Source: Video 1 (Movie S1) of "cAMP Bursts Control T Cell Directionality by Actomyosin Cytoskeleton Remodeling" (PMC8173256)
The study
The authors use live imaging of CEM cells, a human lymphoblastic T cell line that expresses CXCR4 (the receptor for the chemokine CXCL12), to ask which signalling pathways and cytoskeletal changes are involved in controlling the path of T cells.

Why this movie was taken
It is the basic description of how the cells behave in the standard assay, before any fluorescent marker or sensor is examined. Cells were placed on a glass coverslip coated with VCAM-1 (an adhesion molecule) and CXCL12 (1 µg/ml each) just before imaging started, and kept at 37°C in saline buffer with 5% serum. Single panel, transmitted light on a wide-field microscope; there is no fluorescence, so grey levels show only cell outline and texture. One image every 10 s, 190 frames; the printed clock (min:s) runs from 00:00 to 31:30. Scale bar 10 µm. The paper does not identify the individual objects in the field.

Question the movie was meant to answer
What do the shape and position of T cells do over time on a surface coated with VCAM-1 and CXCL12?

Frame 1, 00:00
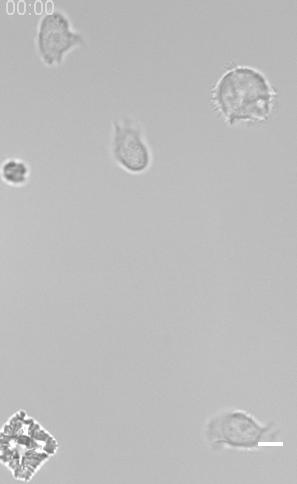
CEM T cells use two cues on this coverslip. VCAM-1 is a ligand for the integrin α4β1, which gives the cells grip, and CXCL12 activates CXCR4, a G-protein-coupled receptor. In T cells generally, CXCR4 signalling raises integrin affinity and drives Rac-dependent actin assembly into a thin leading lamella, while RhoA and myosin II contract the rear, or uropod. Because the coating is meant to be uniform, it should offer no imposed direction, so any polarity and turning would have to come largely from within the cells. The movie asks how shape and path evolve under those conditions.

Several cells have already attached and broken symmetry. The lowest cell has a thin veil on one side and a narrow, stranded projection opposite, probably front and uropod. The central cell, about 20 µm long, has a smooth, rounded end and a thin, ragged one; a still image cannot say whether the ragged end is advancing lamella or retracting tail. The uppermost cell is irregular, with a pointed side projection. The largest cell, over 20 µm across, is rounder and fringed with fine spikes, either filopodia or retraction fibres, without a clear axis. The small round body, about 10 µm, may be an unspread or dying cell. The angular object is probably a crystal, useful as a stationary reference.

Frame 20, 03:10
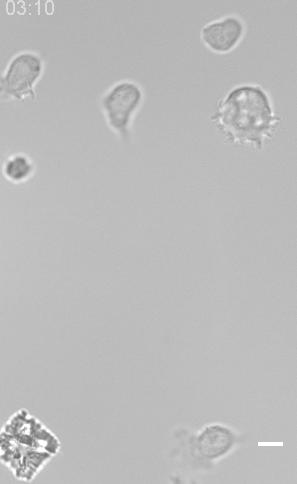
The attached T cells turn polarity into crawling, with thin ragged ends leading and smooth rounded ends following. That settles the central cell: its ragged end was the front, and it advances about 17 µm, roughly 5–6 µm/min. Around 02:10 its front broadens, by 02:40 it splits into two lobes, and by 03:10 one compact front remains, tilted to one side, with the rear drawn into a tail. Two actin-rich protrusions probably competed, and losing one may steer the cell without an external gradient.

The uppermost cell loses its side projection, leads with its spiky margin and turns after 01:40. The lowest cell withdraws its tail by 01:40 but moves its body less, while its veil spreads and becomes patchy. The largest cell shifts about 7 µm by 01:40, toward the side where its spikes become concentrated, then stops, so this early polarity is not sustained.

A round newcomer probably settles out of the medium: an out-of-focus ball enters at 01:30, and a sharp sphere lies nearby at 01:40. It moves quickly at first, probably loosely attached, then slows and becomes angular, consistent with adhesion and symmetry breaking. The small round body scarcely moves.

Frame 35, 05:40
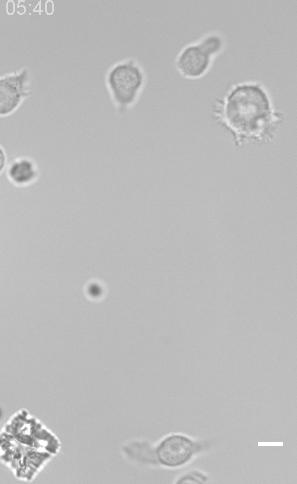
The polarized T cells keep a front and rear while their speeds diverge. The lowest cell now commits: its patchy veil consolidates by 05:20 into a tongue-like lamella ahead, confirming the veil as the front, and its body follows about 16 µm with a thin tail behind. Rac-driven actin assembly probably feeds this sheet. Another cell lies at the adjacent field edge, so some earlier patchiness may have been its margin.

The angular newcomer becomes a crawler, elongating and then pinching by 05:40 into a leading body and a trailing knob, probably a uropod squeezed by actomyosin. The central cell goes straighter but slower, about 3.5 µm/min, with small spikes flickering at its front; its tail shortens late, consistent with rear detachment.

The formerly uppermost cell nearly leaves the field, then returns by 05:40 with spikes leading, suggesting a turn or repolarization out of view. The largest cell keeps its spikes but scarcely advances, so protrusion alone is not producing travel.

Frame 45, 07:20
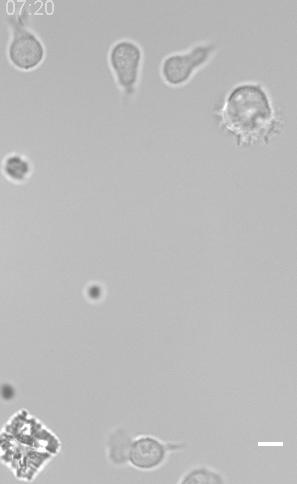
The T cells move by loosely coupled front extension and rear retraction, so they stretch and shorten as they crawl. The central cell shows this best: its front advances while the tail stays put until about 06:50, lengthening the cell from roughly 20 to 24 µm, then the tail catches up, probably as integrin bonds release under myosin tension. Its leading end turns smooth, so the earlier "ragged ends lead" rule is too simple.

The lowest cell's tongue broadens into a fan while its body gains on it, moving about 11 µm. Sideways actin assembly without much net advance would explain this.

The returning cell is fastest, near 10 µm/min. By 06:30 its front narrows and bends to a new heading, and the rounded body follows, so the protrusion steers the cell.

The newcomer's body leads smoothly while its knob stretches into a tail with a ragged tip, either a lingering attachment or a competing front. The largest cell still protrudes spikes without travelling.

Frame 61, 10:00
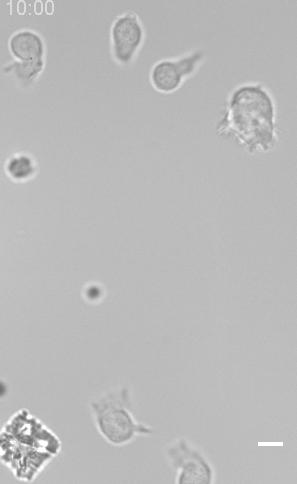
The returning T cell reverses, showing that a front and rear are not fixed. It first follows its narrow front for about 11 µm, then rounds up and stalls around 08:40. A small protrusion emerges from its former rear by 09:10, spreads into a ragged lamella, and the body follows it back. Rac activity and actin assembly probably collapsed at the old front and restarted opposite, though the edge of the field hides part of the first front.

The lowest cell turns gradually instead. Its fan breaks into lobes, the leading lobe is lost after 09:30, and sideward prongs remain as the body travels about 15 µm, again fitting competition between protrusions.

The newcomer's body advances until about 09:10, then its tail shortens, favouring a lingering attachment over a competing front. The central cell keeps its heading at about 4–5 µm/min. The largest cell elongates into its spiky side while its smooth rear stays put, strengthening polarity without yet crawling.

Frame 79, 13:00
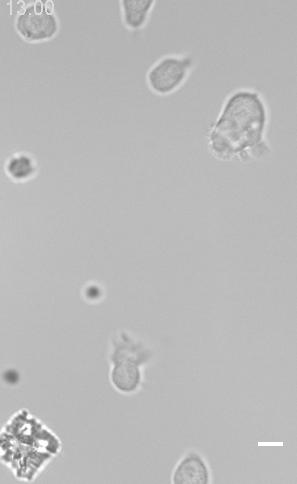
The returning T cell reverses a second time, so its polarity is unstable, not just reset once. Its body runs into its new front, covering about 10 µm by 10:30, and rounds up with no lamella. Spikes appear on the opposite side at 11:00 and become one narrow protrusion at 11:30. The cell then follows it at about 11 µm/min. Probably Rac-driven actin assembly fades as the front is consumed, and a new site wins during the rounded pause.

The lowest cell holds one heading instead, travelling about 20 µm behind a continually reshaped lamella. Its side prong shortens but is carried along, so it was not a fixed anchor.

The newcomer stalls: around 11:00 its contents swell into the tail, then the cell shortens to an oval. My lingering-attachment reading of that tail is therefore less secure. The largest cell's spiky front becomes more lobed by 13:00, and its rear finally moves a little, an early sign of coupling. The central cell keeps its heading and is leaving the field.

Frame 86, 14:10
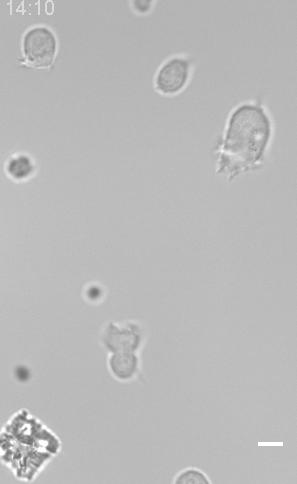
The largest T cell finally couples protrusion to travel. Its spiky front pushes forward throughout, advancing about 7–8 µm, while its smooth rear holds until about 13:20 and then follows by roughly 5 µm. Rear bonds to VCAM-1 probably had to release under myosin tension before its persistent actin spikes could produce crawling.

The returning cell, now in the corner beside the clock, reverses a third time. It has rounded up against the field edge and lost its narrow front, then moves back inward at about 8 µm/min. Already moving when still rounded, it sends out a single spike ahead at 13:20 that widens into a pronged lamella by 14:10, so here the visible protrusion follows the onset of movement.

The lowest cell keeps its heading at about 4 µm/min. Its lamella fills out into a broad, two-cornered front joined to the body by a waist, perhaps as cytoplasm is squeezed forward. Neither corner has won, so its next turn is open.

The newcomer absorbs its tail knob by 13:20 but stays put as an oval: losing the tail does not restart it. Two other cells continue out of the field.

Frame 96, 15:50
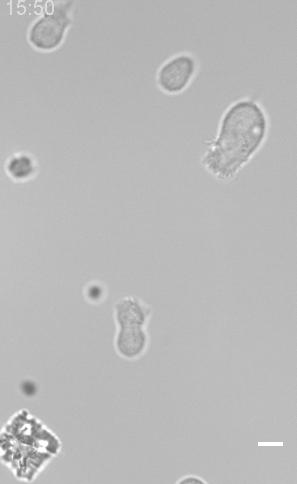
The corner cell reverses a fourth time, so this one cell's polarity is persistently unstable; no other tracked cell has yet turned back in this way. Its lamella narrows into a thin, ragged projection by 14:40 while the body stalls, then shrinks to a stub by 15:00. New spikes appear on the opposite side by 15:20, and the cell heads that way at roughly 10 µm/min. Here the front withdraws instead of being overrun by the body; probably it failed to gain firm α4β1 grip, letting actin assembly restart opposite.

The lowest cell keeps its polarity and speeds up to about 6 µm/min. Its two-cornered front narrows, raggedness persisting longest on one corner, and the path shifts slightly that way, a weak sign of steering. The trailing strand disappears by 15:20.

The largest cell swings its front sideways while its rear stays put, so its front–rear coupling is intermittent. Granular cytoplasm fills the thin front by 15:50. The newcomer briefly forms a small point but remains stalled.

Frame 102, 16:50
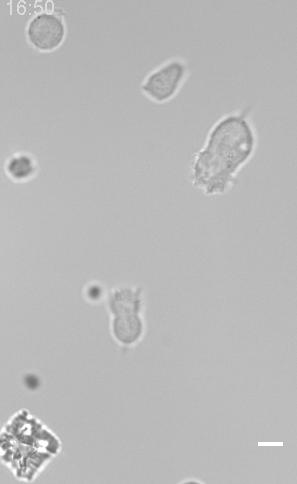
The largest T cell now moves as one unit: its spiky front and smooth rear both advance about 7 µm in this minute, ending the intermittent coupling of the last interval. A thin strand lengthens behind the rear, probably a retraction fibre still held by α4β1–VCAM-1 bonds while the rest of the rear releases. A side spike beside the front extends by 16:40 and is gone by 16:50 without turning the cell.

The corner cell reverses again. It follows its protrusion toward the field edge until about 16:10, rounds up, then moves back inward at roughly 10–12 µm/min, leaving ragged remnants of the old front behind. No new lamella is visible, so the return may reflect cortical contraction or recoil on weak adhesions rather than a restarted actin front.

The newcomer restarts, shifting about 5–6 µm; its small point fades and re-forms on the leading side by 16:50. The lowest cell keeps its heading at 4–5 µm/min but re-forms a two-cornered front, so its earlier narrowing did not settle the competition.

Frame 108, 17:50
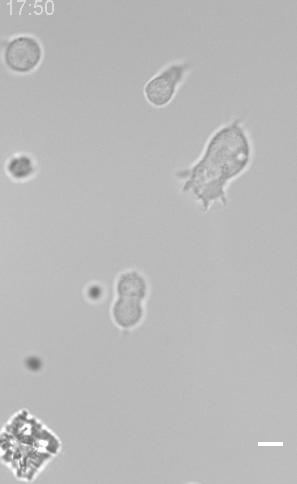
The corner T cell keeps travelling and now shows a protrusion, which weakens my recoil explanation. Tiny spikes appear on its leading side at 17:00, lengthen into one thin projection by 17:20 and are largely gone by 17:30, while the rounded body covers about 13 µm, curving toward the adjacent field edge. Renewed actin assembly with weak adhesion probably drives this. A drifting particle moves the other way, but it lies more than 100 µm off, so it says little about flow around this cell.

The lowest cell resolves its two-cornered front with neither corner winning: by 17:30 the front has rounded into a lobe about as large as the rear one. Most of its roughly 6–7 µm advance precedes 17:30, then it slows, perhaps as cytoplasm fills the front faster than new lamella forms.

The largest cell gathers its spikes into fewer, thicker prongs, one sideways. Its front gains about 6 µm but its rear only 3–4, so last interval's tight coupling did not persist.

The newcomer loses its point and pinches into a body and tail with little travel.

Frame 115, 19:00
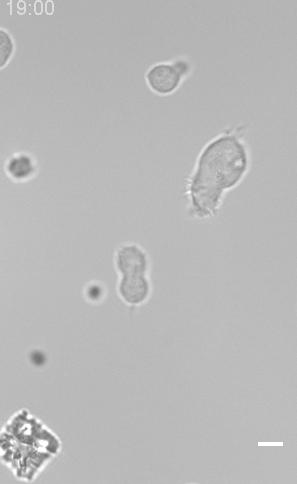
The lowest T cell renews its front and speeds up, its front advancing about 10 µm and its rear 9 µm, near 8–9 µm/min. The rounded front lobe sprouts ridges and spikes by 18:00, broadens into a ragged lamella by 18:10, then fills and smooths, rounding again by 19:00. This supports the previous idea that cytoplasm fills each new actin-rich lamella. One pointed corner outlasts the others until about 18:50, with only a slight tilt of the axis. The waist travels with the cell.

The newcomer's small knob stays nearly fixed while its rounded body swings around it and draws about 4 µm closer. That strengthens the adhesive-tail reading again, with the body probably poorly gripped and pulled by contraction.

The largest cell loses its sideways prong by about 18:20, and its front narrows to short spikes. Its rear gains only about 3 µm, leaving several ragged strands, probably retraction fibres. The corner cell accelerates after 18:20 to about 12 µm/min and is leaving the field.

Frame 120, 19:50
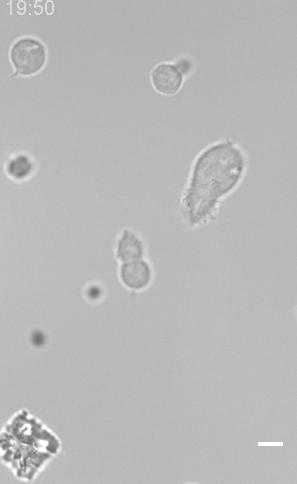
The lowest T cell keeps crawling while it separates its contents more sharply. Front and rear both advance about 6 µm, near 7 µm/min, but from 19:20 the waist tightens, the rear lobe becomes rounder, and the front, instead of filling and smoothing, tapers to a ragged point by 19:40. A contractile ring-like constriction may be limiting flow of cytoplasm forward, so filling is not automatic after each new protrusion.

The corner cell, which never wholly left the field, reverses again at the edge. It comes back in slowly until 19:20, then at over 20 µm/min. Such speed without a visible lamella ahead suggests weak adhesion. A thin spike appears on its trailing side by 19:50; it could be a retracting tail or a new protrusion. The distant drifting particle moves in a different direction, so nothing here points to bulk flow.

The largest cell narrows its front to a tip and advances about 4 µm at both ends; its rear strands shorten, consistent with bond release. The newcomer barely moves. Its knob is blurred, so it probably sits above the surface, like a lifted uropod, which weakens my adhesive-tail reading.

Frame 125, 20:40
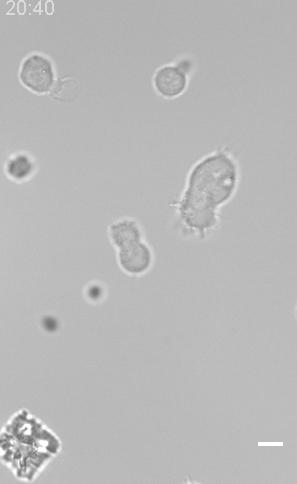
The corner T cell rebuilds a front after stalling, and this time a visible protrusion precedes travel. Its body barely moves until about 20:20, while small spikes appear on its inward side at 20:10. It then shifts about 7 µm in 20 s, and by 20:40 a thin, nearly transparent veil extends ahead and to one side, probably a new Rac-driven actin sheet. The trailing spike first lengthens, then moves round, becomes a blurred knob and disappears on the side the cell then moves toward, so it behaves as a short-lived protrusion, not a passive tail.

The lowest cell's pointed front rounds into a full lobe by 20:30 while the waist stays tight, weakening my idea that the constriction limits forward flow. By 20:40 the waist loosens and the front re-forms as a ragged, two-cornered lamella tilted to one side. The rear gains about 6 µm, the front only 4.

The largest cell advances 4–5 µm as its tapered front broadens and a side spike grows, leaving new rear strands. The newcomer remains stalled.

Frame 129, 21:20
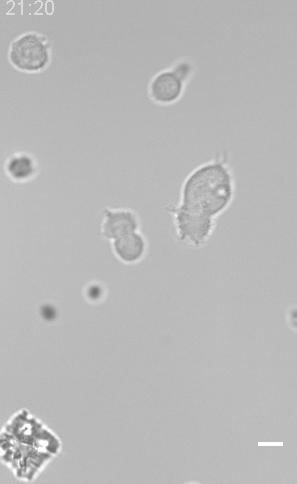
The corner T cell loses its new front, so a veil alone does not commit a cell to travel. Its body jumps about 6 µm away from the veil by 20:50, leaving a ragged remnant; the body edges back toward this, then shifts away again as it disappears by 21:20, with only short spikes left. Detachment of a poorly gripping front followed by cortical recoil could explain both jumps. Fluid motion is not supported: a floating particle about 100 µm away moves in these two steps, but it wanders as much when the cell is still.

The lowest cell remains coupled: its front rounds at 20:50, then becomes a broad, square lamella with one sharper corner. Front and rear gain about 5 µm and the waist tightens again.

The largest cell advances about 3–4 µm. Its thick prongs shorten into a fringe and a waist forms, while its side spike stays almost in place without steering. The newcomer restarts slowly, its body moving about 3 µm and its knob trailing, fitting a uropod.

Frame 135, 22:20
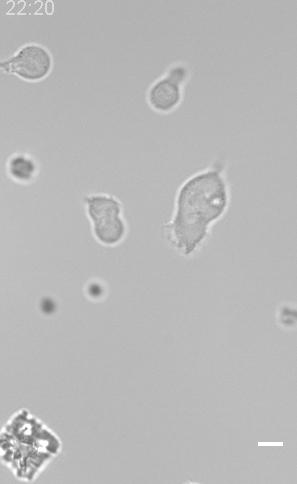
The corner T cell grows a new front before its body responds. After its old spikes vanish, a fine spike appears on the field-edge side by 21:50, then lengthens and thickens into a forked projection reaching the edge by 22:20. The body shifts only about 4 µm, mostly sideways to it, so this looks like outward actin growth rather than a stretched tether. The floating particle loops separately, so flow does not explain the projection.

The lowest cell speeds up: its rear gains about 10 µm and its front 8–9. Its lamella rounds, roughens, then forms a wedge with one sharp corner by 22:10, while the waist widens, probably letting cytoplasm pass forward. The path tilts toward that corner, supporting protrusion-based steering.

The largest cell advances 4–5 µm at the front and 3–4 at the rear. Its waist largely fades as the front tapers, while the side spike gives way to a fringe. The newcomer creeps about 3 µm, briefly pointed ahead, its knob following like a uropod.

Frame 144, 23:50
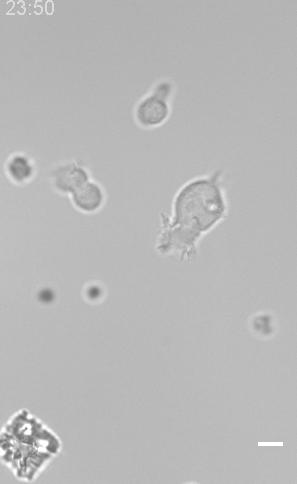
The lowest T cell steers toward its persistent front corner and keeps speeding up: both lobes advance about 16–17 µm, near 11 µm/min. The sharp corner survives until about 22:50. By 23:20 a ragged, blurred veil occupies that side, and the rear follows the tilted heading. This strengthens protrusion-based steering. The waist tightens by 23:00 without slowing the cell, so my suggestion that a wider waist helped it accelerate looks doubtful.

The corner cell follows its projection out of the field, so this front did commit. Its body jumps about 7 µm by 22:40, then slows. A blurred clump entering opposite, probably floating, drifts mostly after 23:00, so shared flow is unlikely.

The newcomer becomes a steady crawler, with body and knob both advancing about 8 µm as its body alternates between angular and round; this supports the uropod reading. The largest cell instead broadens its front into diverging spikes while its body gains only about 3 µm. Its rear strand stays extended until 23:40, then shortens, probably through bond release.

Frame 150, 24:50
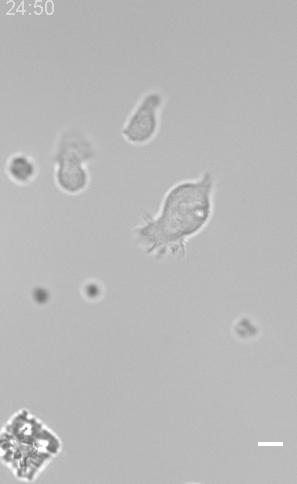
The lowest T cell steers again by choosing between two protrusions. A faint veil sprouts beside its existing front by 24:00, the front forks at 24:10, and the older branch fades by 24:20. The new veil broadens while cytoplasm follows into its base, and the rear lobe swings in behind, travelling about 9 µm. Rac-driven actin assembly probably shifted to the new site. The sheet is blurred, so it may be lifted off the VCAM-1 rather than gripping it.

The largest cell speeds up: its granular contents fill the thin front by about 24:20, its spikes then fan toward one side, and that side advances about 8 µm as the body follows by roughly 5. Its rear strand thickens into a tapered tail that moves along, so it is no longer a fixed tether.

The newcomer advances about 6–7 µm, with brief points forming ahead and its knob following. By 24:50 its neck has filled, so the separate uropod knob is not permanent.

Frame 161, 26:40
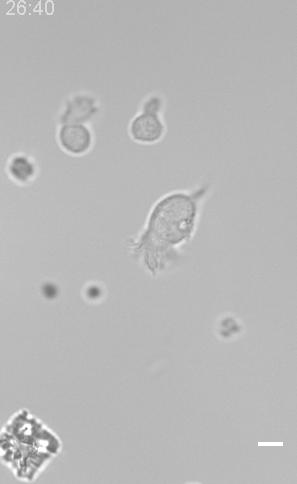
The lowest T cell renews its front repeatedly while holding one heading. Front and rear both advance about 16 µm, near 9 µm/min. Its veil becomes a ragged, two-pointed sheet by 25:40, broadens at 26:00, and fills into a smooth lobe by 26:20. By 26:40 the lobe is ragged again, the waist has tightened and the rear is almost spherical. Actin extension, cytoplasmic filling and cortical contraction probably alternate here.

The newcomer stops being a steady crawler. Its neck re-forms by 25:30, and it advances until about 25:50. Body and knob then drift back together by roughly 5 µm, with no clear new front on the knob side. Slippage on weak α4β1 adhesions is likelier than full reversal, and the floating bodies do not share the movement.

The largest cell couples well, its body and front moving about 6–7 µm. Its spikes condense into a compact fringe by 26:00, then splay again, while its tapered tail thins into a drawn-out strand, suggesting the rear tip is again lagging on residual adhesions.

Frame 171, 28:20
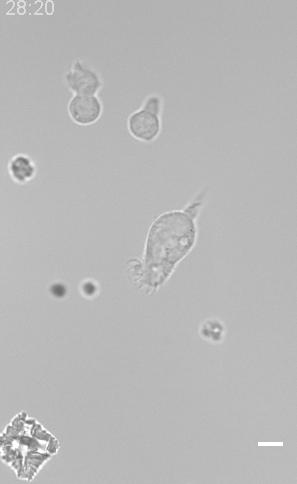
The lowest T cell completes another front-renewal cycle without losing its axis. Its ragged front fills into a lobe by 27:30, the waist widens, then corners and spikes flare at 28:00 and the waist tightens again. The front gains about 14 µm and the rear 12, near 7–8 µm/min. Its sheet sharpens after a focus shift, so my inference from blur that it was lifted is insecure.

The largest cell stays coupled, both ends gaining about 7 µm. A faint side veil spreads by 27:10 and is gone by 27:50, while the opposite side keeps its spikes, again fitting competition between protrusions. Granular cytoplasm fills the front by 28:20. The tail's tip barely moves as the body leaves it, stretching into split strands, strong evidence for residual adhesion, probably through α4β1.

The newcomer drifts knob-first about 4 µm until 27:30, then returns, with a small point on its original leading side at 28:00. This retained axis supports slippage over full reversal.

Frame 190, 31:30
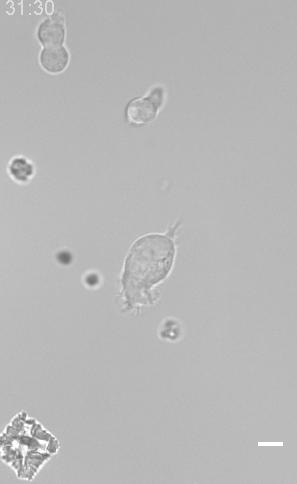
The largest T cell shows that its actin-rich front and its held rear must cooperate before it travels. Until about 30:00 the front splays and re-forms prongs while the body gains only 2–3 µm and the tail tip creeps in by about 4 µm. By 30:30 a broad, fringed lamella spreads to one side and granular cytoplasm then fills it. The rear margin and tail tip each advance about 10 µm by 31:30, consistent with wider grip in front and α4β1 bond release behind.

The lowest cell completes another front-renewal cycle at about 8 µm/min. Ragged veils persist on one side at 30:30 and 31:00, and its path bends that way while its long axis hardly turns, again supporting protrusion-based steering.

The newcomer makes points on its original leading side at 28:50 and 29:50, yet drifts about 7 µm knob-first after 29:20. By 31:10 its body rounds into a refractile ball while the knob keeps its contrast, so the body is probably lifting off the surface, as weak frontal grip would allow.

Across the movie, these T cells keep remaking shape and heading on a coating meant to be uniform, which favours internally generated polarity.

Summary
T cells on VCAM-1 and CXCL12 crawl by coupling a changing front to a rear that must release. From other work, CXCL12 raises α4β1 affinity on T cells, rapidly and transiently (PMC5076515), and gives CEM cells a lamellipodium in front and a uropod behind (PMC2808253); Rac-driven actin in front and myosin contraction behind are the likely engines, but no molecule is visible here. Several cells are already polarized at 00:00, and by 03:10 the central cell crawls at 5–6 µm/min, leaving the field around 13:00. The lowest cell withdraws an early tail, commits by about 05:40, and then repeatedly extends, fills and renews its front. It travels about 130 µm net from 13:00 to 31:30, near 7 µm/min. The largest cell starts round and spiky, elongates by 10:00, crawls from about 13:20, and covers nearly 70 µm by the end. The uppermost cell, later called the returning and then the corner cell, is one cell that reverses at least six times between 08:40 and 19:00. The newcomer settles at about 01:40, polarizes, repeatedly stalls or drifts backward, and finally rounds up. The small round body stays put, a useful non-migrating comparison.

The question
The movie answers this clearly as description and only partly as mechanism. T cells alternate between rounded, elongated, two-lobed and spread shapes, and most change position, with varied speed and persistence. The lowest cell shows sustained travel (13:00, 19:00, 22:20, 31:30), and the largest shows slow polarization followed by crawling in roughly the opposite direction. Those opposing paths argue against one shared gradient or flow. Turns often follow a surviving protrusion (22:20–24:20), while the reversing cell often passes through a rounded pause. Few cells are followed and several cross the field edge, so rates of turning cannot be generalized, and without a control coating the movie cannot show that either ligand causes the behaviour.

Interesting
1. The lowest cell carries a waist between two lobes from about 13:00 to 31:30, and the waist tightens and loosens without consistently changing speed. It could be a cortical actomyosin ring, or simply mark the nuclear boundary. In the study's companion movie of another cell, myosin IIA gathers mainly toward one end, which changes sides, so a ring should not be assumed. I am confident of the shape but not its cause. Imaging myosin II and the nucleus, with blebbistatin, would test this.

2. Cells on the same coating differ in polarity stability: one cell reverses every few minutes, whereas the lowest and largest cells keep their axis for long periods. Differences in CXCR4 or α4β1 level, or in grip, could explain this; so could an unstable uropod, since disrupting microtubules in T cells causes frequent turning through RhoA and ROCK (PMC2808253). The difference is clear, but it rests on a single reversing cell. Tracking many cells, measuring both receptors, and varying VCAM-1 density would test it.

3. The newcomer extends points on one side yet drifts knob-first (25:50–27:30, after 29:20), so polarity and traction may be separable. Its body rounds and becomes refractile at 31:10, as if lifting, which fits poor grip. Confidence is moderate, because local fluid motion was not measured. Interference reflection or traction imaging, with flow tracers, could show whether its front grips.

